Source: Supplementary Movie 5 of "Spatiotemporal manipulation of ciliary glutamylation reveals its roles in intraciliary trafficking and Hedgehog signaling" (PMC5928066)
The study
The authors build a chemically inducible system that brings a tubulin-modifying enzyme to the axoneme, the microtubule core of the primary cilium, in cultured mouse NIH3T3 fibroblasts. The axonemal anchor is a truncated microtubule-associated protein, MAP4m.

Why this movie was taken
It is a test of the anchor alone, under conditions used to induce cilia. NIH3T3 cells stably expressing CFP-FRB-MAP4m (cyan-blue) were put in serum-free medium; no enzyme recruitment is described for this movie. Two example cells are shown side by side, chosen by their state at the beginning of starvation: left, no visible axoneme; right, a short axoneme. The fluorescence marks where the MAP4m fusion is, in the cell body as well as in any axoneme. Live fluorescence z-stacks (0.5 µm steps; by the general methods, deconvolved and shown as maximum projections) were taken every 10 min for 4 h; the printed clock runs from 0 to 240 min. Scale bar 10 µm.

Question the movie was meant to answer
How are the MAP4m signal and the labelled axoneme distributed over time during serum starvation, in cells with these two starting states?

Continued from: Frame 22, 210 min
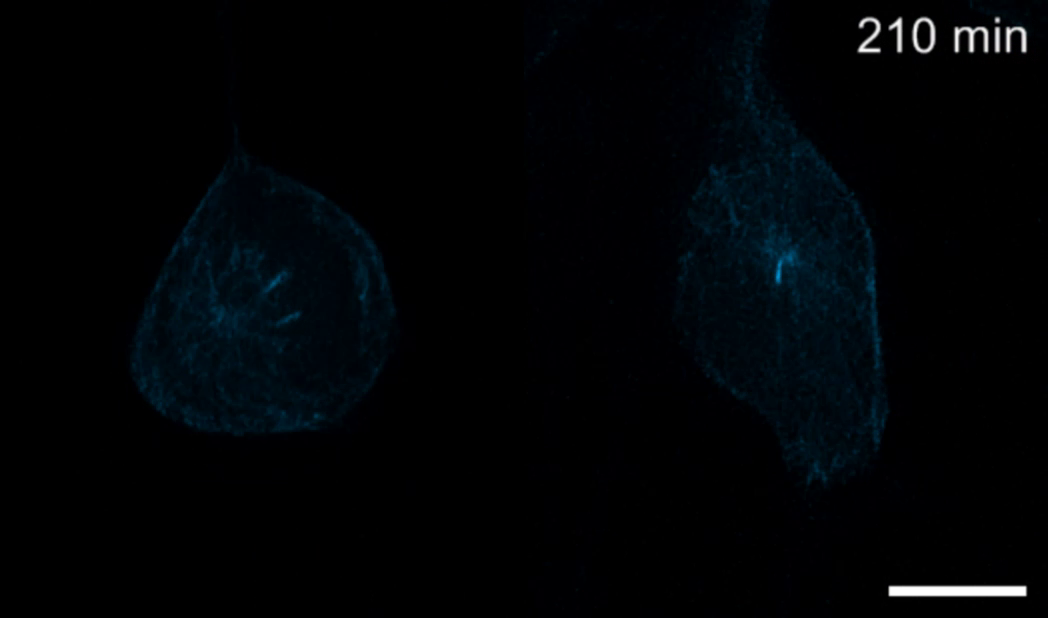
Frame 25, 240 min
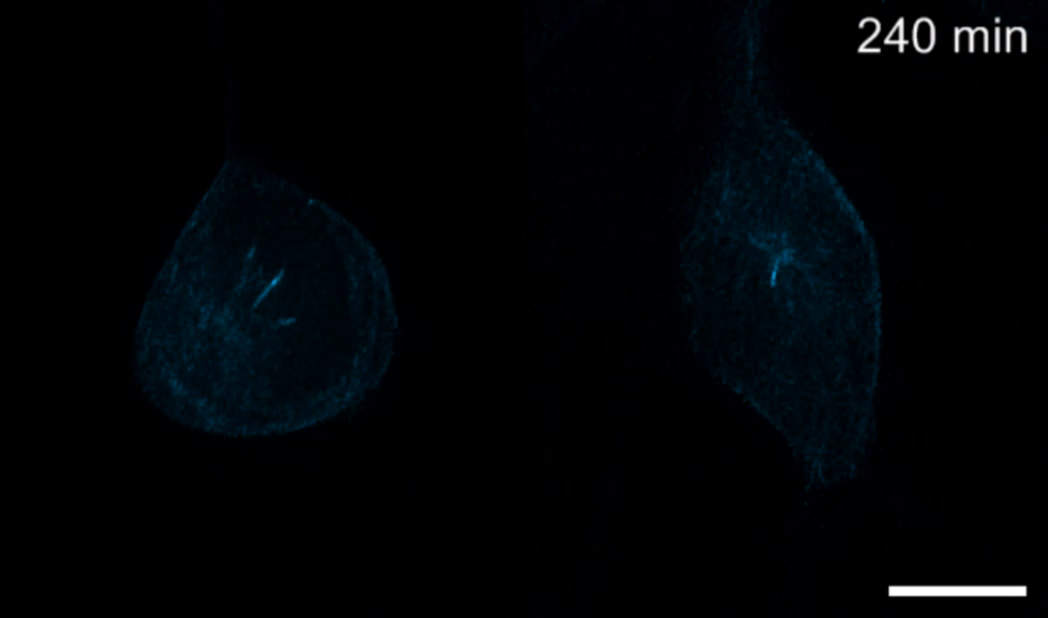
The left fibroblast's two rods now behave differently, which strengthens the case for the first as an axoneme. The second shortens to about 1.2 µm by 220 min and stays short, ending slightly kinked, though it keeps its brightness; a small cytoplasmic bundle would do this. The original sharpens and recovers from 2.3 to nearly 3.5 µm at the same angle, as it did after its earlier dips. Its extension is again toward the aster while the free end barely moves, so tilt or anchor filling a dim proximal stretch fits better than tip growth. A third short streak brightens at 240 min, near where fainter ones showed at 170 to 190 min, as the aster becomes diffuse. Short MAP4m-rich segments therefore keep forming or coming into view here, and MAP4m alone cannot settle the rod's identity.

The right cell's axoneme stays near 2 µm, while its aster gathers into a few bright arms at the base. Over 4 h this axoneme persists with the anchor present and ends only slightly longer in projection than it began, at about 1.9 against 1.3 µm. Both cells retain a substantial cytoplasmic MAP4m pool.

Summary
During serum starvation, fibroblasts can build a primary cilium from a basal body. Stable axonemal doublets and dynamic cytoplasmic microtubules can both bind MAP4m. At 0 min, the left cell carries the anchor in a dense cluster and network without a distinct axoneme, while the right cell already has a rod of about 1.3 µm. By 30 min, MAP4m outlines an aster at one end of the right rod, probably marking its basal body. In the left cell, a streak beside the presumed nucleus is a straight rod of about 2 µm at 40 min and about 3.5 µm at 90 min. It dims for a frame or so near 110, 140 and 200 min but keeps its angle and ends at nearly 3.5 µm, so it is probably a persistent axoneme, although short streaks come and go nearby. The right axoneme appears to lengthen to 3.4 µm at 100 min, falls to about 1.4 µm by 120 min and ends near 2 µm; changing tilt fits the fall best. Both cells draw in their long processes. The left cell rounds, and its dense MAP4m cluster disperses into a more even label.

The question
The movie answers partly. In the right cell, MAP4m marks cytoplasmic microtubules and a persistent axoneme throughout (0–240 min), so the anchor is compatible with maintaining it. In the left cell, signal goes from cytoplasm only (0 min) to cytoplasm plus a probable new axoneme (from about 40 min). The left cell's brightest cytoplasmic signal halves between 90 and 210 min while its typical signal hardly changes, so the anchor is mostly spreading out with the microtubules as the cluster breaks up. The right cell does not dim, which argues against bleaching alone if both were imaged alike. Each rod holds only about 1–2% of its cell's projected label, so loading an axoneme should not visibly drain the cytoplasm, and transfer is not shown. Projected length is a lower limit, so growth rates remain unresolved. Full-length MAP4 enters cilia and limits their length (PMC4617596). Whether the truncated anchor does so cannot be judged from two cells without a ciliary marker or an anchor-free control.

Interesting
First, the left rod lies 3–4 µm from the aster, yet its axis points to within 1–1.5 µm of the aster's centre (150–190 min). Centrosomal arrays are clearly radial, whereas Golgi-nucleated microtubules are mainly tangential (PMC4113106), so the aster is more likely centrosomal. The axoneme's proximal stretch may then be dim or hidden in depth, or the rod may be a bundle. My confidence is moderate for the offset and low for its cause. Co-imaging ARL13B, centrin and a Golgi marker would test this.

Second, the right axoneme's apparent length rises and falls (0–120 min) with its base still in the aster. The fall, near 0.1 µm per minute, is several times faster than the gradual resorption seen live in kidney cells (0.02–0.03 µm per minute; PMC6699714), and it stops without loss of the rod. Swinging of the cilium is therefore likelier than cycles of assembly and resorption, with moderate confidence; some real growth in the first 100 min remains possible. Measuring length in the three-dimensional stacks, with a membrane marker, would separate them.

Third, short MAP4m-bearing segments recur at two places beside the left rod, as spots or faint streaks from about 140 min and as brighter rods after 200 min, while the cell rounds and its aster becomes diffuse. MAP4m may stabilise a few microtubules while others turn over, but starvation or light stress could contribute. Confidence is low. Comparing anchor expression levels and anchor-free cells, with EB3 and acetylated-tubulin labelling, would test this.

